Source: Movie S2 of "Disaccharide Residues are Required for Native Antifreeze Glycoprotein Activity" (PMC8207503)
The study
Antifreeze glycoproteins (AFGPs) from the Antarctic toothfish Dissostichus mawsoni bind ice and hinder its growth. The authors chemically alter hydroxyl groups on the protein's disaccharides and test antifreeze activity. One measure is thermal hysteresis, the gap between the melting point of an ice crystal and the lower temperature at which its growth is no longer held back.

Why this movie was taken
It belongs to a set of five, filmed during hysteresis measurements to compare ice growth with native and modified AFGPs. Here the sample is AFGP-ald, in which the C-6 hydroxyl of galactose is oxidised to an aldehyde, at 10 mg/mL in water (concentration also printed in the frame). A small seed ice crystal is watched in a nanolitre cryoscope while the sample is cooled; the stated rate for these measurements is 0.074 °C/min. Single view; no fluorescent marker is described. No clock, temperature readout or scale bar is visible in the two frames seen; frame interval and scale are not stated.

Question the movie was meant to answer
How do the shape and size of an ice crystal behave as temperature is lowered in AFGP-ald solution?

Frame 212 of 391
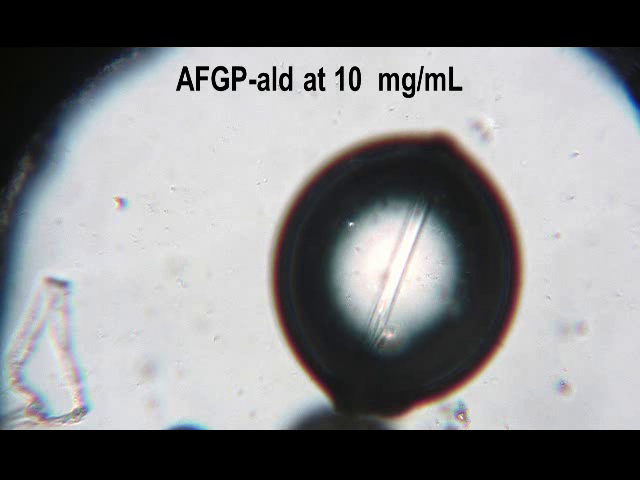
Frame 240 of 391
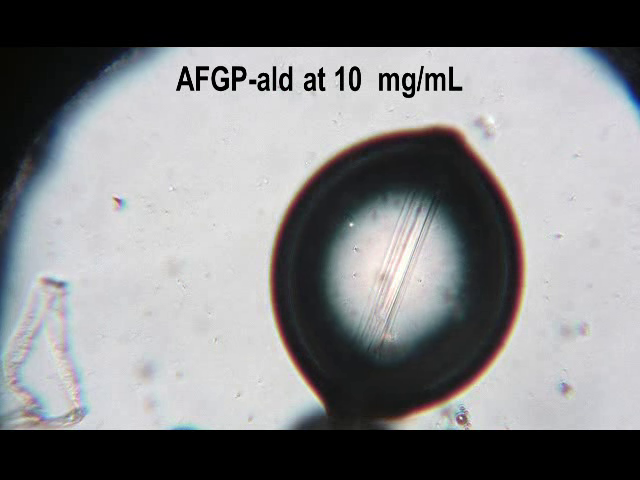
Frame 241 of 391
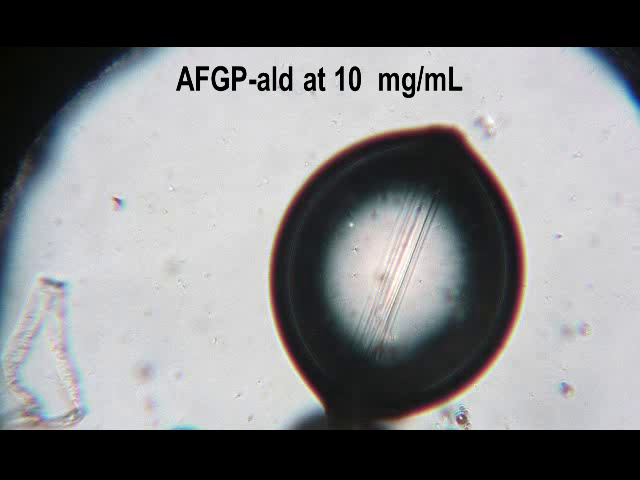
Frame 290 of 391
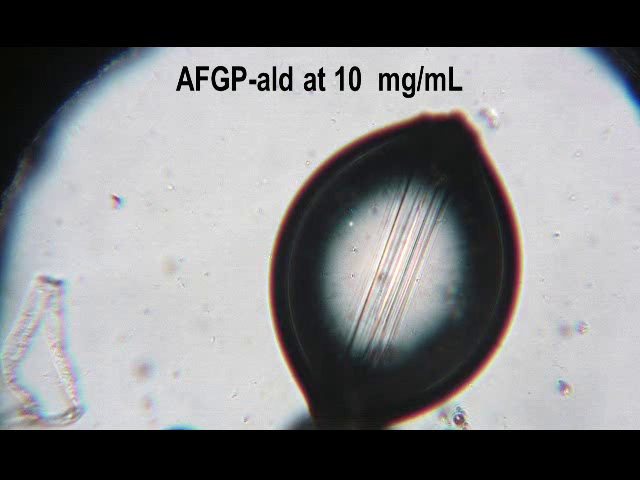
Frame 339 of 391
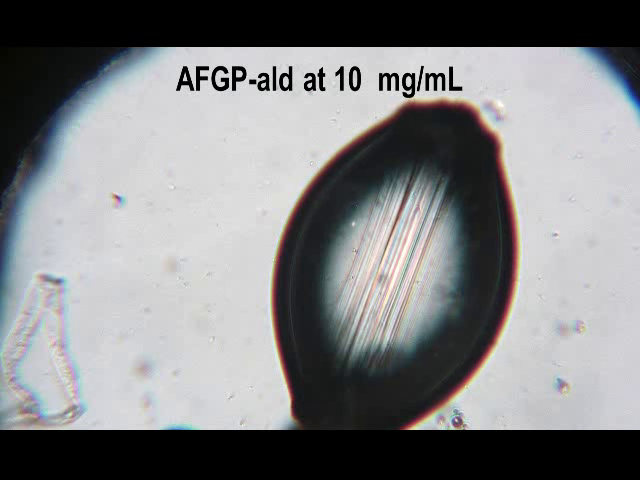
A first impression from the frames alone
Ice widens by successive fine parallel ridges or needles, not by smooth advance of its faces. Frames: new fine lines appear at increasing distance from the original bar until they cover most of the clear centre, all on one axis and without visible side branches. Established: AFGPs bind mainly prism faces, and ice escaping inhibition grows as spicules along the c-axis. Inference: pinned flanks may be bypassed by new needles starting beside them, from a step, an unprotected site or the frozen ends under the rim and growing back through the liquid. The last option would mean that sideways spread is really axial growth from a hidden base. Grooves on one crystal would look alike.

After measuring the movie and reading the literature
Antifreeze-treated ice widens as parallel lengthwise lines
Once ice breaks free of a modified fish antifreeze, it spreads sideways while adding fixed lengthwise lines, as the bundles of parallel ice needles that the authors already describe would do.

The test that matters most came out mixed. If sideways growth were a moving edge carrying each line outward, new lines should slide before they stop. Of 31 line tracks born after refocusing ended (three bands, so lines repeat), 9 slid outward by at least 1.5 px, 16 moved less than 1 px, and none moved inward that far. Synthetic pop-up lines gave 0 of 8 and synthetic edge-riding lines 2 of 6. Some sliding is therefore real, but about half the lines form in place, and lengthwise needles remain open.

What is seen, in one droplet: ice in oxidised fish antifreeze glycoprotein escapes as a thin spicule, thickens to a bar, then spreads sideways. Dark lines across it rise from 6 at frame 235 to 16 at 300 and 23 at 360, some being debris or fringes. They share one direction within a few degrees with no side branches seen. The start is uncertain because of refocusing until about frame 241; the later spread was at near-constant focus.

The claim that faces do not advance smoothly is not established. The outer boundary moves nearly linearly, about 0.30 px per frame on the left and 0.20 on the right, but with scatter of about 2 px, which is too coarse to exclude steps. Lines well behind it stay almost fixed (shift 0-0.5 px per interval after frame 285), though older inner lines crept inward by up to 2.2 px. Stripes that were only edge fringes should have travelled with the boundary.

The native protein movie repeats this on a smaller scale, 1 of 4 other movies, with 5 of 15 band tracks sliding. Carboxyl and isopropylidene variants and isoform 8 show thick edges and no dense bundle, but focus and scale differ and line counts overlap.

The paper already reports the finding: several more spicules growing parallel to the first, and 'bundles of spicules parallel to the initial spicules' that 'appear to thicken', with AFGP-ald 'the same or at least very similar'. Its Figures 4 and 5 do not show this growth. The nearest other paper opened describes spicular bursts along the c-axis with moderate antifreezes.

My reading, about 50%, is a ridged flank that advances and leaves grooves; separate lengthwise needles are about 35%. Only a rough space-time description is new. Crystal axis, protein pinning and whether the lines are grooves or separate needles are untested, and would need polarised or depth-resolved imaging with labelled protein.

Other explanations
1. Separate needles shooting lengthwise, each seen only when complete (the authors' 'rapid propagation of several more spicules'). For: 16 of 31 tracks form in place; the first spicule covered some 75-90 px within about 3 frames (46-49), so a fast tip would be missed. Against: 9 of 31 tracks slide sideways, though a needle that thickens would do that too. Axial lags of 0 to -2 frames do not decide, because fixed lines dominate the correlation. About 35%.
2. Fringes or lensing of one smooth widening crystal. For: an outer pale/dark pair behaves like an edge fringe. Against: inner lines stay within about 0.5 px per interval while the boundary moves 20-30 px. About 10% for the whole; fringes probably add to the counts.
3. Lines present earlier and revealed by refocusing. For: the apparent onset at 231-241 overlaps it. Against: spread continued for about 100 frames at near-constant focus. About 5% for the whole, likely for part of the onset.

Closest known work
Nearest: PMC8207503 (source, opened): same parallel spicule bundles, native, said to hold for AFGP-ald; what is left is only a space-time measurement. PMC3481565 (opened in part): moderate-AFP burst as spicules along the c-axis, local growth near the freezing point more pronounced in AFGP, stepwise a-axis growth for the plant protein LpIBP; no line-by-line spread of a flank in the passages read. PMC7175324 (opened in part): AFGP bursts from the bipyramid tips and binds first prism planes; no ridges in the passages read. PMC5338005 (opened in part): space-time plots of oscillating ice growth with AFGP and a general mention of impurity stripes; basal faces, microgravity. PMC3510999 opened, no match for the terms.

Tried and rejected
Withdrawn: the statement that one line slid from -37.8 to -46.3 px over frames 301-341. At frame 301 that tracker was not on a dark line (contrast -2.0), so only about -40.8 to -46.3 over 321-341 stands; free tracking starts that line at -40.8 in frame 322, moving 4.0 px. Also withdrawn: 'inner lines fixed within 0.5 px' as a rule; over 245 on, 8 old inner tracks moved -0.2 to -2.2 px. The path tracker of a check was forced inward, so its slopes are unused. An axis of 23.4 deg gave a false sweep along the lines; about 20 deg was used instead. Onset by local change scattered by 16-54 frames along one line: too noisy to exclude axial growth, though it did follow the slow lower part of the first spicule (46 to 93). Not possible here: polarisation, depth, protein location, real speed (no scale or frame interval).

